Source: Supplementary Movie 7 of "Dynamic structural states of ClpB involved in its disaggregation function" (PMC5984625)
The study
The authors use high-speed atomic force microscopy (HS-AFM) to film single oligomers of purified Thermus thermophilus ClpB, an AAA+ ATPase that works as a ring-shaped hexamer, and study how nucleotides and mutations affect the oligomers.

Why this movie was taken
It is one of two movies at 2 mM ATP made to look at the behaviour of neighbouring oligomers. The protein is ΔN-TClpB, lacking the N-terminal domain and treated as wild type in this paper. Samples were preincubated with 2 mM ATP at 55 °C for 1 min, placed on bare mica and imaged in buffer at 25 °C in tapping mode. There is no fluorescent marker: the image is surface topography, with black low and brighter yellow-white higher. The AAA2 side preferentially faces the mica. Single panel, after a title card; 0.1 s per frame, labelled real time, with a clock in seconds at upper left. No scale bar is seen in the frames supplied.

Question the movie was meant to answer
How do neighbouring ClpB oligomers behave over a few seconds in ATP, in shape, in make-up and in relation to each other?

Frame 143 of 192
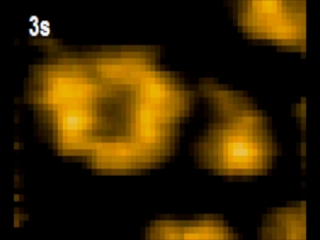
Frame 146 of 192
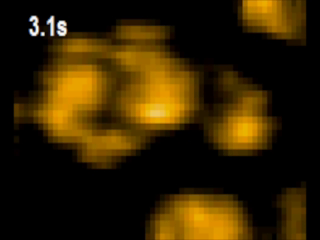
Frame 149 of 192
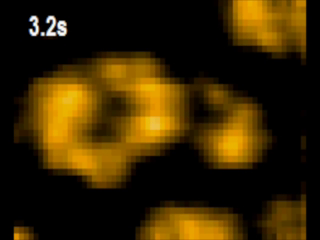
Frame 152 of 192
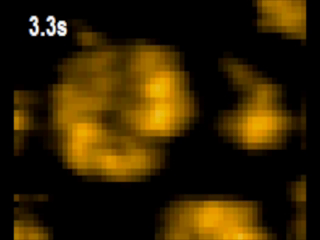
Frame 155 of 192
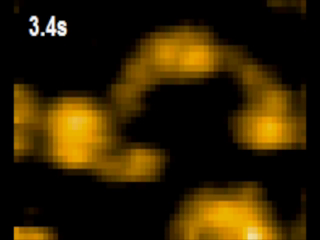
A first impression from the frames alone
A block of probably two subunits changes partner as one piece. Seen: the segment shows two peaks at 3.3-3.4 s, separates at 3.4-3.6 s with about a third of the ring's traced bulk, and from 3.7 s keeps a near-constant spacing from the partial assembly. The movie's title already announces shuffling, so the possible novelty is the size of the unit. If exchange runs through dimers or larger blocks, mixing kinetics and the allowed compositions of mixed rings would differ from those for single monomers. Inference: peaks are not a firm subunit count, tip broadening inflates small pieces, and the join is not clearly sealed by the end.

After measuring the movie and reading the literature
A ring piece moves to a neighbouring assembly
In one filmed event, a piece of a ClpB ring, probably two or three of its subunits, breaks away and within about a third of a second settles against a neighbouring fragment; the paper already calls this subunit reshuffling, and the exact number of subunits cannot be read from the movie.

What is missing comes first: this is one event in one of the two 'shuffling' movies, and no calibrated volumes, labelled subunits or no-hydrolysis control exist here to fix the size or cause.

ClpB works as a ring of six subunits that is known to fall apart and swap members. The question is how big the swapped unit is.

The event is real. Each AFM scan is repeated about three times in the file, leaving 47 distinct images. After wobbling and opening from 2.3 s, the ring splits at 3.4 s. The ridge between donor and right-hand segment falls from 0.84 of peak height to 0.11 by 3.5 s. The segment swings up and, at 3.7 s, sits between the donor and the small neighbouring fragment. A bridge to that fragment appears (0.00-0.26 before, 0.29-0.51 after). At 3.9 s the donor bridge is gone (0.01) and the fragment bridge remains (0.29).

Three parts of the original description weaken. First, spacing from the fragment is not evidence of joining by itself: it was already 11.6-14.2 nm before. Second, the switch is incomplete: in most later scans the segment is bridged to both sides almost equally. Third, 'as one piece' is inferred: at 3.6 s the segment reads 0.78 ring-sixths plus a loose streak, against 1.75-1.84 just before and 1.77 just after.

The size stays open. By share of volume the segment is about 2.0-2.5 subunits. Simulated tip broadening adds at most 0.36. But volume counts poorly: about 1-1.5 units go missing from donor plus segment, a higher threshold gives only 1.0-1.5, and in Movie 4 a single ring ranges over about 5.0-7.9 units around an opening. By crest profile, the segment shows three maxima about 4 nm apart at 3.4 s, and end lobes 7.3-8 nm apart later, matching the authors' trimer trace. A trimer would be their half-spiral unit. I give at least two subunits 80%: two 45%, three 35%.

The source paper states that ring disassembly into two parts and subunit reshuffling were seen in Movies 7 and 8, and reports dimers and trimers in solution with ATP. It does not size the moved block. Splitting into two oligomers for shuffling is already proposed for KaiC. I saw no clean transfer in the Movie 8 frames sampled. Tip damage is not excluded. What is left as new is a rough, unsettled size for one event.

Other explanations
Rivals 1-3 are alternative counts; 4-6 can overlap them.
1. Half-spiral trimer moves rather than a dimer (35%). For: three crest maxima in two scans, authors' ruler, half-spiral unit in the text. Against: volume share 2.0-2.5; only one or two maxima in the other scans.
2. Dimer moves (45%). For: volume share, two peaks at 3.3 s. Against: the two lobes are 7.3-8 nm apart, wider than the 5.9 nm ring pitch (35.2 nm/6).
3. Single protomer plus a low arm or tail (about 15%). For: 0.78 units at 3.6 s; 1.0-1.5 units at the higher threshold; tip inflation. Against: 1.5-1.9 at the middle threshold in the other early scans; two lobes.
4. The piece at 3.7 s is not, or not only, the piece at 3.5 s (loss and replacement or addition from solution; about 15%). For: 3.6 s shrinkage, large jumps per scan, missing 1-1.5 units. Against: a series of nearby positions.
5. Tip-driven breakage and crowding contribute, rather than ATP-driven exchange alone (about 35%). For: horizontal line cut at 2.3 s, single event, mica. Against: a ring persists through hundreds of scans in Movie 4. Untested.
6. Mere adjacency with no functional joining (about 35%). For: same peak spacing before and after, donor bridge almost as strong, join unsealed. Against: bridge increase, and the 3.9 s scan.

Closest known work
PMC5984625 (source, opened): same event named as reshuffling; trimer half-spiral unit and dimer/trimer pools reported; differs in not sizing the moved block. This is the nearest paper; all that is left as new is a rough size (2-3 subunits) for one event.
PMC11957059 (KaiC-CI, passages read): same idea for another hexameric ATPase, hexamers split randomly into two oligomers for shuffling, so exchange by blocks is an already proposed model; differs in protein, bulk chromatography and modelling rather than a filmed event.
PMC8376356 (passages read): models ClpB conformations from the same HS-AFM data, half-spiral as dimer of trimers; no exchange found in passages read.
PMC5684232 (abstract only): HS-AFM of proteasome alpha7 disassembly; different system and question.
The ClpB biochemical exchange paper cited as ref 22 was not found or opened; searches 19-21, 32, 33, 37, 38 gave no measured ClpB exchange-unit size.

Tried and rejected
Raw volume as a subunit count after 4.0 s: rejected, because total apparent volume rises about 1.7-fold from 3.4 to 4.6 s with brightness.
Constant segment-acceptor spacing as proof of binding: rejected, the spacing was 11.6-14.2 nm before transfer.
Tip broadening as full explanation of the size: not sufficient, simulation adds at most 0.36 unit (idealised pillars), but volume also depends on threshold.
Outline length as a count: ambiguous. Segment 12.7-14.9 nm and donor 16.8-20.7 nm give about 2 and 3 with the ring pitch or 3-4 and 4-5 with the authors' open-form traces; the paths were hand-anchored.
Automatic split detector: finds 3.6, 3.7, 3.8, 4.1 and 4.3 s here, but misses 3.4, 3.5 and 3.9 s and also flags distorted scans, so it is only a rough screen of other movies.
Absolute height: palette is monotone but only ordinal, base clipped to black.

